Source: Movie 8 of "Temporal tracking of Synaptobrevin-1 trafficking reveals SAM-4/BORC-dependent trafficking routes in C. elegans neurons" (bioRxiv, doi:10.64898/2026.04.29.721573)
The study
The authors hold newly made SNB-1 in the endoplasmic reticulum (ER) of touch receptor neurons with the RUSH system, release it by feeding the worms biotin, and follow by live imaging how it travels through the cell body and axon.

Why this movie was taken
It shows the major neurite of a PLM touch neuron in an anaesthetised wild-type L4 larva, 20 min after biotin feeding. Green is SNB-1::SBP::eGFP, the protein released from the ER; magenta is CTNS-1::mCherry, a lysosomal membrane protein. It is a single merged panel, without a printed clock. The two colours were taken one after the other on a spinning disk microscope, at 3.2 frames per second (about 0.3 s per frame); playback is 10 frames per second. Scale bar 5 µm. Which end of the neurite faces the cell body is not labelled.

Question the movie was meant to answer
At this time after release, how do the SNB-1 and CTNS-1 signals in the neurite move, and do they travel together or separately?

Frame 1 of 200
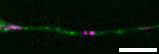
The PLM touch neuron supplies its distant synapses by packaging newly made synaptic vesicle proteins in the cell body and sending them out along its microtubule-filled neurite. SNB-1, the vesicle v-SNARE, normally passes from ER through Golgi into precursor carriers. From other work, the kinesin-3 UNC-104 pulls these outward and dynein pulls cargo back; in PLM some vesicle-protein carriers also hold CTNS-1, and these SV-lysosomes move mostly toward the cell body (PMC11081264). Biotin has freed SNB-1 from its ER hook, so the experiment asks whether the released pool travels with CTNS-1, a lysosomal membrane protein, or separately.

Twenty minutes after biotin feeding, SNB-1 is already in the neurite, as discrete puncta on a fainter continuous signal. The puncta are probably carriers; the continuous signal could be protein still in axonal ER, or unresolved small carriers. Two compact CTNS-1 compartments, about 1 µm apart, contain little obvious SNB-1, and the nearest bright SNB-1 punctum lacks CTNS-1. At the thicker, SNB-1-rich end, probably nearer the cell body, an elongated CTNS-1 compartment lies within SNB-1. A fainter CTNS-1 spot near the opposite end sits on the continuous SNB-1 signal without a clear SNB-1 peak of its own. Overlap in a neurite filled with SNB-1 cannot show a shared carrier; that needs an SNB-1 peak that moves with CTNS-1.

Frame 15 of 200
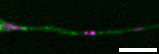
The neurite is already sending SNB-1 carriers away from the thick end, while its compact lysosomal compartments stay nearly still. Beyond the CTNS-1 pair, one SNB-1 spot without CTNS-1 runs outward about 1.8 µm at roughly 0.8 µm/s, and a second, farther out, covers about 2.5 µm at a similar or slower speed. UNC-104 is the likely motor if the thick end faces the cell body. The bright SNB-1 punctum beside the pair dims and spreads within the first 2 s, leaving a weak residue; its cargo probably moved off or split into smaller carriers, although a focus change could also dim it. The pair shifts only 0.1-0.2 µm, as expected for anchored or paused organelles. Just beyond the elongated CTNS-1 compartment an SNB-1 punctum with little CTNS-1 brightens; whether it emerged from that compartment or arrived from elsewhere is unresolved.

The faint CTNS-1 spot behaves differently: it moves about 1 µm toward the thick end, against this SNB-1 flow. SNB-1 underneath it is no brighter than an SNB-1-filled neurite would give, so this is CTNS-1 transport, with co-transported SNB-1 unproven. If the thick end faces the cell body, the run is retrograde, probably dynein-driven.

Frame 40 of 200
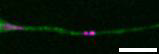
The neurite now carries CTNS-1 and SNB-1 in opposite directions. Over about 6 s a single CTNS-1 carrier runs about 5.5 µm toward the thick end until it reaches the CTNS-1 pair, averaging 0.9 µm/s. It starts near 1 µm/s, slows to about 0.4 µm/s while crossing an SNB-1-rich patch nearly 4 µm beyond the pair, then reaches about 1.6 µm/s without reversing. SNB-1 adds hardly anything along this track apart from the patch it crosses, so the carrier is chiefly a CTNS-1 organelle; a little SNB-1 cannot be excluded. If the thick end faces the cell body, dynein is the likely motor, and the slowing may reflect motor competition or obstacles at the patch.

Meanwhile several SNB-1 spots without obvious CTNS-1 run the other way, both between the thick end and the pair and beyond the pair, at about 1-1.2 µm/s. At least two of them pass through or leave the place where an SNB-1 punctum had lingered beyond the elongated compartment, so that punctum was probably a stopping point.

By the end, the CTNS-1 carrier can no longer be separated from the pair; it may be passing, pausing there or fusing. The pair and the elongated compartment stay put.

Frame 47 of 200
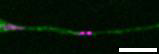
The neurite now moves the CTNS-1 pair it had held almost still, so these compartments were paused rather than firmly anchored. Over about 2 s both members creep 0.4-0.5 µm toward the thick end. The elongated compartment does not shift with them, so this is not whole-animal drift. Their speed, near 0.2 µm/s, is several times slower than the CTNS-1 carrier's run, perhaps because they are bulky, loosely tethered or pulled by opposing motors. The move follows the carrier's arrival, but cause and effect cannot be inferred.

The carrier does not visibly run on, although faint CTNS-1 appears just ahead of the pair and nearly touches it by the end. This may be the carrier coming out on the far side, or a membrane extension from the pair. Meanwhile, an SNB-1 punctum without obvious CTNS-1 moves outward at roughly 0.6 µm/s and meets that faint CTNS-1, so the overlap of the two proteins there is probably two carriers crossing. A second, faster SNB-1 spot sets out behind it. Both fit separate, outward SNB-1 transport, probably by UNC-104 if the thick end faces the cell body.

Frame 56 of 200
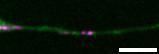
The CTNS-1 carrier now appears to pass the lysosomal pair, so permanent fusion with it looks less likely. Faint CTNS-1 beside the pair advances more than 1 µm toward the thick end in under 1 s and nearly stops about 2 µm ahead. This burst-and-pause behaviour fits motor-driven transport, although a fragment budding from the pair could look similar.

SNB-1 goes the other way through the same place. The outward SNB-1 punctum crosses the CTNS-1 carrier, which briefly brightens the signal there, then reaches the inner pair member and, about 0.3 s later, the outer one, where it stays. A second SNB-1 spot runs outward toward them at about 1.7 µm/s. A patch of SNB-1 with little CTNS-1 lingers between the carrier and the pair. So brief mixing of the two signals here comes from SNB-1 carriers passing CTNS-1 organelles. The pair stops creeping and slips back only 0.1 µm.

The elongated compartment is also more dynamic than "anchored" implied. A bright CTNS-1 body appears at its thick-end side and edges outward, while its far tip stays put. A separate organelle may be arriving from beyond the view, or the compartment may be separating into two bodies.

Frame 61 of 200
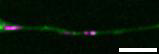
The neurite is moving a second CTNS-1 organelle, this time away from the thick end and opposite to the CTNS-1 carrier. Over about 1.6 s this bright body advances roughly 0.5-0.8 µm and its trailing edge comes clear. It closes on the stationary far part of the elongated compartment until a single continuous CTNS-1 signal remains. That favours a mobile organelle arriving over my earlier alternative, one compartment splitting in two; docking, fusion and simple close contact still look alike. If the cell body lies at the thick end, a kinesin is the likely motor. A bright SNB-1 patch with little CTNS-1 stays behind at the thick end, so the body does not take that pool with it.

At the CTNS-1 pair, SNB-1 remains halted on the outer member throughout, making it the brightest point of the neurite. The passing carrier has paused there for about 2 s, perhaps because the organelle partly blocks its track.

The pair itself slips back 0.3-0.4 µm, nearly undoing its earlier creep, as loose tethering or opposing motors would allow. The CTNS-1 carrier ahead stays essentially paused.

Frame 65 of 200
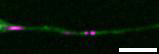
The neurite pushes the bright CTNS-1 body farther from the thick end, onto the dimmer far part of the elongated compartment. Over about 1.25 s the trailing edge of the CTNS-1 signal shifts roughly 0.5 µm and its leading edge about 0.3 µm, until both parts form one compact, symmetrical signal. Fusion or docking would look like this, but so would a mobile organelle sliding alongside a stationary one. The bright SNB-1 patch at the thick end stays behind, so that pool is not moving with this organelle.

SNB-1 also behaves independently at the CTNS-1 pair. The SNB-1 that had halted on the outer member leaves it and appears just beyond, then starts along the neurite, while the pair stays put. This is probably the same carrier that reached the pair about 3 s earlier, paused and moved on; a brief overlap need not mean shared cargo. As it leaves, another SNB-1 signal reaches the inner member. The SNB-1 patch behind the CTNS-1 carrier fades, while that carrier remains paused.

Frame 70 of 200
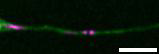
The neurite is now carrying SNB-1 outward without CTNS-1. The small SNB-1 spot separates from the outer side of the CTNS-1 pair and advances roughly 1.2 µm in 1.25 s, near 1 µm/s. This supports a separate small carrier, with UNC-104 the likely motor if the thick end faces the cell body. SNB-1 overlap then shows up on the inner and next on the outer pair member, another carrier passing through, while the pair shifts less than 0.2 µm.

The CTNS-1 carrier reverses for the first time, edging about 0.3 µm back toward the pair and stretching, as opposing motors could produce.

The bright CTNS-1 body reaches its farthest point and turns back: its brightest part tilts and shifts toward the thick end, while the front tip stays but dims. My earlier fusion alternative is therefore weaker. A mobile organelle that overlapped a stationary one and is now retreating from it is the simplest reading, though one flexible compartment redistributing its membrane is also possible.

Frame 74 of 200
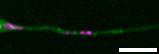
The neurite keeps its outward SNB-1 traffic moving. The small SNB-1 spot beyond the CTNS-1 pair speeds up to about 1.4 µm/s and advances about 1.7 µm, entering the brighter SNB-1 patch almost 4 µm past the pair without a visible stop. At the pair, overlapping SNB-1 fades. Meanwhile the pair creeps about 0.3 µm the opposite way, toward the thick end, so its motion is uncoupled from this SNB-1.

An SNB-1-rich spot appears between the stretched CTNS-1 carrier and the pair, about 1 µm from the carrier's CTNS-1. Its position shifts outward from frame to frame, so it is probably another SNB-1 carrier that has come past the CTNS-1 carrier, rather than cargo splitting from it.

At the thick end, the bright CTNS-1 body continues back toward that end, tilting as it goes, while the dimmer tip holds position. This favours two separate organelles, one mobile and one parked, over compact fusion.

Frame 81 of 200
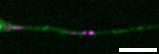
The neurite drives the same outward SNB-1 spot beyond the patch, and its run accelerates. Over about 2 s the spot leaves the patch at about 0.9 µm/s and then reaches roughly 1.7 µm/s, with no CTNS-1 on it. That fast phase fits kinesin-3, presumably UNC-104 if the thick end faces the cell body. The patch itself stays behind, so it holds other SNB-1, perhaps several carriers or a local swelling.

The CTNS-1 carrier continues its reversal, moving about 0.6 µm toward the pair. The SNB-1-rich spot between them disappears as the pair's inner member gains SNB-1, which it loses again by the end. This favours a separate SNB-1 carrier that passed the CTNS-1 carrier and paused briefly at the pair. The pair itself barely moves, then steps 0.2 µm outward.

The bright CTNS-1 body completes its return: within about 1 s it slides a further 0.5 µm or so to the thick end and fades from view there, having reversed a trip of about 1.5 µm. What remains is the parked tip and a dim CTNS-1 signal behind it. Dynein could power the return if the thick end faces the cell body; movement out of focus could add to the fading.

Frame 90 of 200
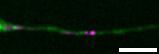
The neurite resumes the CTNS-1 carrier's transport toward the thick end, so its earlier reversal was temporary. The carrier first drifts about 0.3 µm closer to the CTNS-1 pair, then turns and covers about 1 µm, fastest at roughly 0.7 µm/s, as intermittent switching between opposing motors could produce. As it leaves, a small SNB-1-rich spot appears behind it and heads on outward toward the pair, so it is probably a separate carrier passing. The pair completes its outward step and then holds still.

The fast SNB-1 spot continues outward near 1.6 µm/s and leaves the view within about 2 s, while a dim SNB-1 spot remains on its path.

At the elongated compartment, SNB-1 brightens between the rear signal and the tip, perhaps a carrier pausing there, although blur in the colour makes its exact border unreliable. A faint CTNS-1 spot also leaves the tip and edges outward by about 1 µm. It brings no measurable SNB-1 with it, so it looks like a small lysosomal carrier, or a tubule drawn from the parked compartment.

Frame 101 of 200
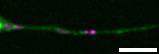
The neurite sends out a small CTNS-1 carrier, so lysosomal transport runs in both directions. The faint CTNS-1 spot beyond the elongated compartment's tip advances about 3.5 µm in 2.8 s, near 1.2 µm/s, until it meets the larger CTNS-1 carrier. This favours a carrier over a tubule, with a kinesin as the likely motor if the thick end faces the cell body. SNB-1 does not brighten along its path, so shared transport is not shown; its dimness makes a small SNB-1 load impossible to exclude.

The larger carrier meanwhile slows to about 0.2 µm/s toward the thick end. Its final elongation on that side may be the incoming carrier overlapping it; fusion cannot be told from passing.

SNB-1 makes its own run over the same stretch: a spot without CTNS-1 covers nearly 4 µm outward at about 1.5 µm/s, passes the larger CTNS-1 carrier and reaches the pair, whose inner member gains SNB-1 at the end. The pair shifts only about 0.2 µm. SNB-1 behind the compartment's tip fluctuates but persists.

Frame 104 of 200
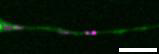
The neurite again brings SNB-1 to nearly stationary CTNS-1 compartments. In under 1 s, the SNB-1 spot that had just reached the pair settles on the inner member, which brightens in SNB-1 by roughly a third and is already fading by the end, while that member moves only about 0.2 µm outward. The outer member changes little. The SNB-1 carrier may be pausing there; fusion cannot be distinguished.

The larger CTNS-1 carrier's brightest part shifts about 0.3 µm toward the pair, leaving a fainter tail behind. Having slowed, the carrier may be reversing again under opposing motors, or the small incoming CTNS-1 carrier may be passing through it. No separate body emerges ahead, so the two remain unresolved.

The elongated compartment's tip holds position but regains SNB-1. Another SNB-1 carrier probably reached the tip, which fits fluctuating overlap rather than progressive sorting.

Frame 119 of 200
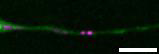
The neurite abruptly pulls the elongated compartment's CTNS-1 tip back to the thick end. In under 1 s the tip, parked there since the start, jumps about 1.3 µm and ends as a compact CTNS-1 body, leaving only a dim remnant. That is a fast motor-driven step, probably by dynein if the thick end faces the cell body, though recoil of a stretched compartment is possible. The body then stays put.

The CTNS-1 pair later moves the same way. Over about 4.7 s both members shift 0.5 µm with their spacing kept, most of it in the last 0.6 s at about 0.6 µm/s. Such coordinated stepping suggests physical linkage or shared pulling. The inner member gradually loses its SNB-1 signal before this step, so lasting SNB-1 transfer looks less likely; another SNB-1 spot then approaches from the thick-end side and reaches the pair as it starts to move.

The large CTNS-1 carrier also advances toward the thick end. Its leading edge moves about 1 µm while its rear lags, leaving it longer and dimmer: stretching under opposing forces, or two carriers separating.

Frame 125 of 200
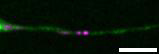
The neurite keeps its CTNS-1 pair moving toward the thick end, turning the earlier step into a sustained run. Over about 1.9 s both members cover another 0.5-0.6 µm, near 0.3 µm/s, with their spacing kept, while the CTNS-1 body at the thick end stays put. This strengthens the case for linked organelles or shared pulling, probably by dynein if that end faces the cell body.

The CTNS-1 carrier does the opposite. Its leading part fades and its CTNS-1 gathers at the end nearer the pair, so its brightest region shifts about 1 µm outward. Its advance toward the thick end was therefore mostly temporary stretching. Recoil under opposing motors fits, as would a second carrier returning to the first.

SNB-1 leaves the pair in the other direction: a spot appears just outside the outer member as the pair recedes and runs outward at about 1 µm/s. It is probably the SNB-1 carrier that reached the pair moments before, and its departure again uncouples most SNB-1 from these compartments.

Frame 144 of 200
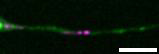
The neurite pauses its lysosomes but keeps exporting SNB-1. One SNB-1 spot without CTNS-1 leaves the thick end and covers about 6.5 µm in under 4 s, near 1.7 µm/s, the longest fast run so far between that end and the CTNS-1 carrier, where it is lost from view. Another, the spot that had left the pair, continues outward about 5 µm at 1.2 µm/s, straight through the SNB-1 patch at about 4 µm. It ends at a farther SNB-1 spot, which brightens as it arrives, so that place probably catches passing carriers. Before this the farther spot drifts about 0.4 µm toward the thick end. UNC-104 is the likely motor for the outward runs if the thick end faces the cell body.

Both members of the CTNS-1 pair stay within roughly 0.1 µm for most of the 6 s, then step about 0.2 µm outward together in the last second, with their spacing kept. Loose tethering or balanced opposing motors would explain this. The CTNS-1 carrier also stays near the pair without a clear run, and the CTNS-1 body at the thick end shows no net transport.

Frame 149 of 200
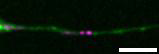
The neurite extends the CTNS-1 pair's small outward step into a short run, so transport of these compartments has now reversed direction. Over about 1.6 s both members first slip back roughly 0.1 µm, then move 0.4-0.5 µm away from the thick end, fastest early in that run (close to 0.9 µm/s for one frame) and slower afterwards. Their spacing barely changes while the thick-end CTNS-1 body holds position, again supporting linkage or shared pulling. If the thick end faces the cell body, kinesin has probably gained the advantage over dynein.

The pair carries little SNB-1 on this run: the weak SNB-1 signal on its members declines slightly rather than moving with them as a bright spot. A separate SNB-1 spot lies just ahead of the outer member. The CTNS-1 carrier stays behind as a faint, stretched body, so it is not firmly coupled to the pair.

Farther out, both SNB-1 spots hold their places without a clear run, consistent with pausing.

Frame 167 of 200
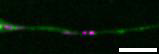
The neurite shows its first clear SNB-1 reversal. An SNB-1 spot without CTNS-1 leaves the thick end and runs about 2.5-3 µm outward in under 2 s, at up to 1.8 µm/s. It halts for about 0.5 s, then turns and returns about 1.6 µm toward the thick end at 0.5-0.6 µm/s. One carrier switching from kinesin to dynein would do this if the thick end faces the cell body, although a second carrier could have taken over at the turn.

The CTNS-1 pair meanwhile moves back and forth, with only slow net progress outward. Both members slip roughly 0.2 µm toward the thick end by mid-interval, then move about 0.5 µm outward, at up to roughly 0.3 µm/s, with their spacing almost unchanged. Net gain is about 0.3 µm, as expected if opposing motors or a loose tether act on linked organelles. The CTNS-1 carrier makes a similar excursion, about 0.5 µm toward the thick end and back, while the thick-end CTNS-1 body hardly moves. This shared timing hints at a local link or a flexing track, though chance remains possible.

The SNB-1 patch nearly 4 µm beyond the pair stays put, as does the farther SNB-1 spot.

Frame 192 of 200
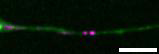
The neurite keeps its CTNS-1 pair parked while the CTNS-1 carrier shuttles beside it, so the two can move independently. Over about 7.8 s both pair members stay within roughly 0.1 µm, but the carrier shifts 0.3-0.5 µm toward them in the first 1.25 s. It then returns 0.8-0.9 µm toward the thick end over about 2.5 s and largely stalls. This weakens the local link or flexing track I suggested last time, and again fits opposing motors acting on one stretched carrier, or two unresolved carriers.

SNB-1 does not follow that return. A spot leaves the carrier's outer side, runs on to the pair and crosses from inner to outer member within about 1 s before appearing just beyond it. Later another SNB-1 spot runs outward about 3.5 µm beyond the patch at 1.6 µm/s. Near the thick end, the returning SNB-1 spot keeps moving back until it merges with the bright SNB-1 there.

A faint CTNS-1 spot with little SNB-1 becomes visible between the carrier and the thick end and drifts about 0.5 µm toward that end. The SNB-1 patch nearly 4 µm beyond the pair keeps its place and brightness, while the farther SNB-1 spot dims, as a site losing carriers would. The thick-end CTNS-1 body shows no net transport.

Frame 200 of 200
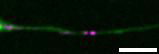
The neurite ends with its larger CTNS-1 compartments parked, while one last SNB-1 spot runs outward and leaves the view in about 1 s. Over about 2.5 s the pair shifts outward by only about 0.1 µm with its spacing kept. The CTNS-1 carrier stays within roughly 0.2 µm, so its last move toward the thick end has stalled, as opposing motors or a loose tether would allow. The thick-end CTNS-1 body also holds position while its SNB-1 overlap rises and partly falls, again fitting passing carriers better than progressive mixing.

The SNB-1 patch nearly 4 µm beyond the pair brightens briefly, then fades in place. Renewed brightening argues against bleaching alone and suggests carriers come and go. The faint CTNS-1 spot near the thick end creeps slightly farther toward that end and spreads.

Across the movie, the two proteins mostly move separately. Small SNB-1 carriers without obvious CTNS-1 run away from the thick end throughout, with one clear return, whereas CTNS-1 organelles run both ways, pause and shuttle. The one long CTNS-1 run goes toward the thick end without a matching SNB-1 spot. Overlap arises mainly where SNB-1 carriers pass or pause at CTNS-1 organelles; a small shared load cannot be excluded.

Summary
The PLM neuron sends newly released SNB-1 along its neurite in small carriers that run away from the thick end throughout the movie, mostly at 0.6-1.8 µm/s and without obvious CTNS-1. CTNS-1 organelles use the same neurite differently. One carrier ran about 5.5 µm toward the thick end by 11 s, averaging 0.9 µm/s, passed the compact CTNS-1 pair by about 16 s, then paused and shuttled nearby. A small CTNS-1 carrier ran outward to it at 26-31 s. A bright CTNS-1 body came about 1.5 µm out of the thick end and went back between 16 and 24 s, and a parked CTNS-1 tip jumped back about 1.3 µm at 33-34 s. The pair stayed near its site until about 36 s, moved about 1 µm toward the thick end by 39 s, and was back near its starting position by 62 s. SNB-1 carriers crossed the pair repeatedly, pausing there for up to about 3 s. One SNB-1 spot left the thick end, turned and returned (47-56 s). Kinesin-3 and dynein probably power this traffic, but the motors are not shown. The thick end is probably the cell-body side: in the companion recording before biotin, ER-held SNB-1 fills a similar bright end.

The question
In this neurite the two signals mostly travel separately. Separate SNB-1 transport is clearest in frames 38-87, where a probable single carrier reaches the pair, pauses and runs on out of view, and in frames 127-139. Separate CTNS-1 transport is clearest in frames 15-35: SNB-1 along that run is barely brighter than the SNB-1 already in the neurite, and it does not rise where the carrier later parks. SNB-1 runs are almost all outward, while CTNS-1 moves both ways. Outward SNB-1 runs are also plentiful in the companion recording at 20 min and absent before biotin, so they depend on release. In other work most CTNS-1 carriers in PLM hold another vesicle protein, SNG-1, and move mainly toward the cell body (PMC11081264), so a small SNB-1 load could be missed here. Compressed colour, sequential capture, faint CTNS-1 on SNB-1 carriers and a single neurite prevent firm proportions.

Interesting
1. The CTNS-1 pair moves with constant spacing and returns near its starting position (frames 1, 125, 200). It could be two linked organelles on an elastic tether, or one dumbbell-shaped compartment. The joint movement is clear; the tether is a guess. Electron microscopy, photobleaching one member, or removing candidate adaptors or tethers would test this.

2. SNB-1 carriers slow or stop at particular places: on the pair (frames 52-61) and at a spot farther out that brightens as a run arrives (frames 125-140). An SNB-1 patch also stays about 4 µm beyond the pair, but the brightest carriers run through it without stopping, so it may be an ER-rich swelling as easily as a pausing site. In other axons vesicle precursors pause at microtubule ends (PMC7873188). Longer kymographs with microtubule-end and ER markers would distinguish these.

3. CTNS-1 organelles show little lasting SNB-1. This may reflect sorting, but if eGFP is on SNB-1's C-terminus it faces the lumen, where acid could hide it. Confidence is low. An acid-resistant tag, or blocking the V-ATPase, should reveal hidden SNB-1.

